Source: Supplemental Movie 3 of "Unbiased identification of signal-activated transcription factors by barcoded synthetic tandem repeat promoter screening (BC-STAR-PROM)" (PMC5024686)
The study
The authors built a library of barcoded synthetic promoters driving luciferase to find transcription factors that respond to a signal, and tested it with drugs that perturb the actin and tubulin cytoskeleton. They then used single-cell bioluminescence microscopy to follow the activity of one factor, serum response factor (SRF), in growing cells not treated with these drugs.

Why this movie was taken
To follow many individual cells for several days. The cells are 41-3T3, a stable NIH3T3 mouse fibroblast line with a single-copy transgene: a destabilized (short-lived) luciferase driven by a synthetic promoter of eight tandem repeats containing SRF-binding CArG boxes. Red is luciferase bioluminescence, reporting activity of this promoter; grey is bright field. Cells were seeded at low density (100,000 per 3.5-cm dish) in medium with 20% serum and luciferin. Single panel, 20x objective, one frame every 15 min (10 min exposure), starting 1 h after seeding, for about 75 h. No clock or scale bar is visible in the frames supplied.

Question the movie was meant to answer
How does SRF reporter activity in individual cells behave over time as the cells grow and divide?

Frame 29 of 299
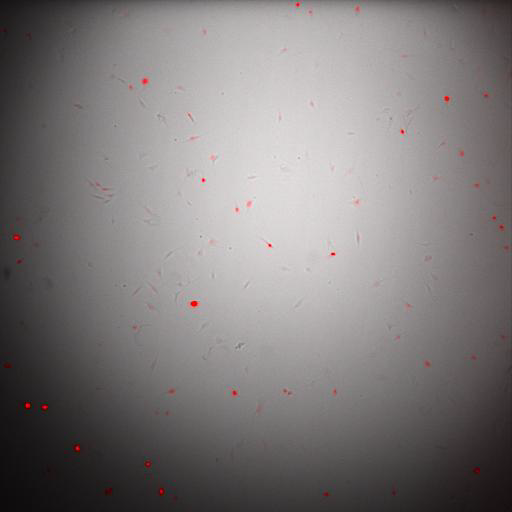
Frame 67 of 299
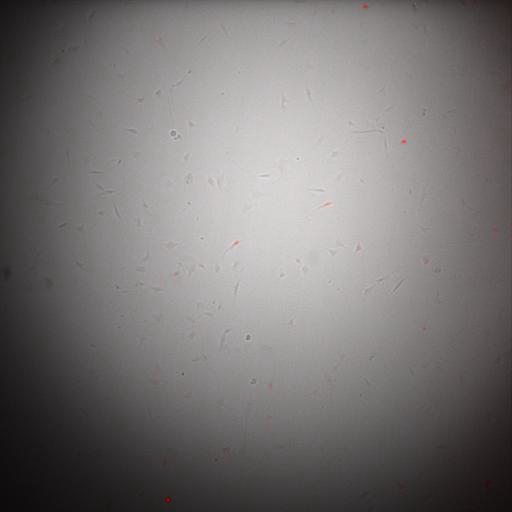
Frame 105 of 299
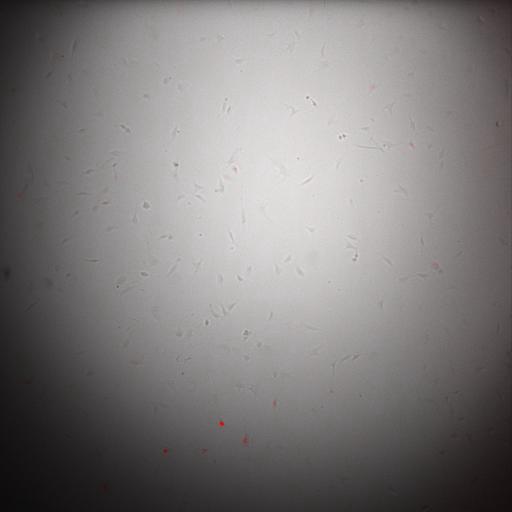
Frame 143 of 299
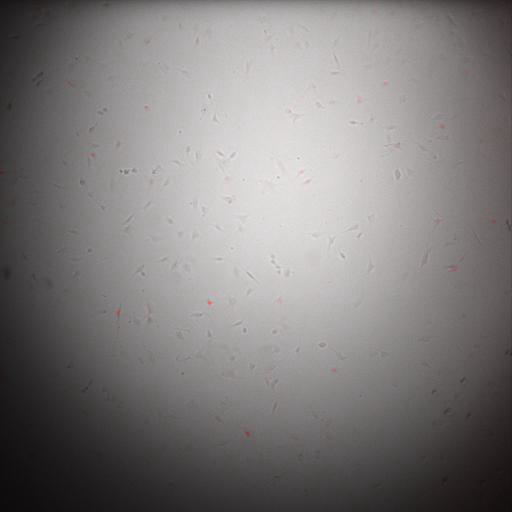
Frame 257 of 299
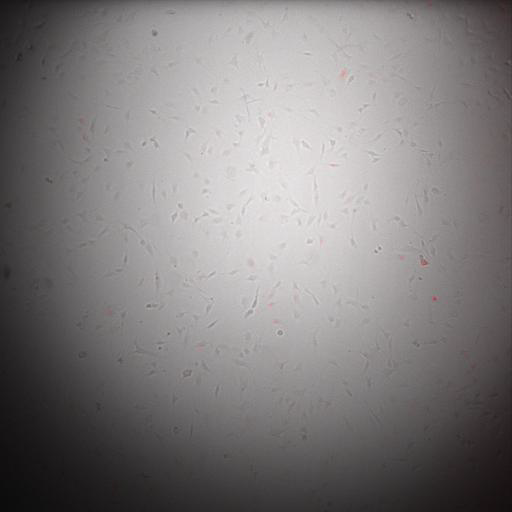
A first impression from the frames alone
SRF reporter bursts about 4-6 h after division, not at mitosis or re-spreading. Several dark cells split, re-spread within about an hour, and then one or both daughters lit 4-6 h after birth. Of 36 strong bursts traced back, 8 had a detected division 3.5-6 h earlier, against about 2 expected for unlit cells, and none had one in the preceding 2.5 h. Serum switches SRF on within about half an hour in resting fibroblasts, so reporter lag alone should not give 5 h. This suggests a distinct early-G1 trigger, perhaps slow actin rebuilding and MRTF release (inference). The window was chosen after seeing examples, so it needs an independent test.

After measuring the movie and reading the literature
SRF reporter lights up hours after division
A minority of newly born mouse fibroblasts switch on an actin-sensitive gene reporter about 4-7 hours after their mother divides, a real but modest effect in these movies that the source paper already reports and plots.

The tests that would settle the mechanism cannot be run: there is no phase marker, F-actin image or MRTF image, and I did not track every cell. What follows is about timing only.

Individual cells do behave as the first reader says. In the cleanest case a cell divides at about frame 95-98, its daughters spread, and one glows from about 5 h and is off by 8 h.

Across the movie the effect is modest. Of 202 detected divisions dark at birth, 17 (8.4%) had light nearby at 3.5-6 h, against 5.3% by chance (p=0.036), and 0 of 202 at 1.25-2.5 h. Average light is not significantly raised in that window (p=0.28 for all divisions; p=0.15 for dark-born ones). Roughly a third of the detected main-movie divisions are doubtful by eye, which dilutes any effect. Movie 5, an independent control-siRNA recording, is stronger: 41 of 160 (25.6%) against 13.8% (p=0.001), but its 1-2.5 h level is simply at chance. Movie 6, with MRTF-A and -B knocked down, gives 7 of 421 against 1.3% (p=0.24), and dense Movie 4 gives 12 of 58 against 17.9% (p=0.26). Movie 6 has so few luminous spots (548 against 4705 after frame 64) that it shows lost signal rather than changed timing.

'Not at mitosis' is too strong. A few dividing cells look lit, although the time-0 peak is inflated because red overlay darkens the channel used to find divisions. The authors also saw induction before cytokinesis in a few cells.

The best explanation is the authors' own: MRTF-dependent SRF activation some hours into the new cycle, in a fraction of cells. Serum response in this line peaks near 2 h (Fig S7E), so simple reporter lag is unlikely to give 5-7 h; that is inference. The reader's early-G1 actin trigger and the authors' G1/S suggestion are equally untested here.

It is not new. The text gives a major peak at 5-7 h after cytokinesis in over 100 cells; Fig 4A shows a cell from this movie lighting about 5 h after division, Fig 4B-C plot the traces and the mean, Fig 4D the MRTF knockdown, and the Movie 3 legend says the same. The conclusion names MRTF release from G-actin. This is a correct rediscovery of the paper's main single-cell result, with nothing observational left over.

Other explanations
1. Chance pairing of bursts with nearby divisions: explains more than half of the hits in both movies (5.3 of 8.4%; 13.8 of 25.6%), but not the Movie 5 excess or Fig 4C. About 5% as the whole explanation.
2. Reporter lag or a slow ramp after cytokinesis or re-spreading: serum peak near 2 h and 0 of 202 lit at 1.25-2.5 h in the main movie argue against a simple lag; 6 of 160 at chance level in Movie 5 gives no extra gap there. Slow ramp not excluded; about 15%.
3. Early-G1 actin rebuilding against G1/S trigger: untested, cannot tell.
4. Residual plating serum effect: analysis starts after frame 64; under 5%.
5. Drift, display or compression artefact for late light: under 2%. Overlay does contaminate time 0.

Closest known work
PMC5024686 (source, opened): same movie, same burst, same timing, same MRTF/actin explanation; the only difference is early G1 (reader) against G1/S (authors). Nothing observational is left as new. PMC12813672 (opened, selected passages): MRTF-SRF needed for efficient cell-cycle progression in fibroblasts; no division-aligned live SRF reporter in passages read. PMC4018493 (opened, keyword passages): MRTF serum response in fibroblasts; no division timing in passages read.

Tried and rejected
Mean-light alignment over all candidate divisions: time-0 peak partly an overlay and detection effect, 3.5-6 h not significant in the main movie. Restricting to dark-born divisions: still p=0.15 in the main movie. Counting lit divisions: p=0.036 main, p=0.001 Movie 5, not significant in Movies 4 and 6. Five literature searches found no other division-aligned SRF reporter study. Full tracking, phase markers and MRTF or F-actin imaging could not be done from these files.

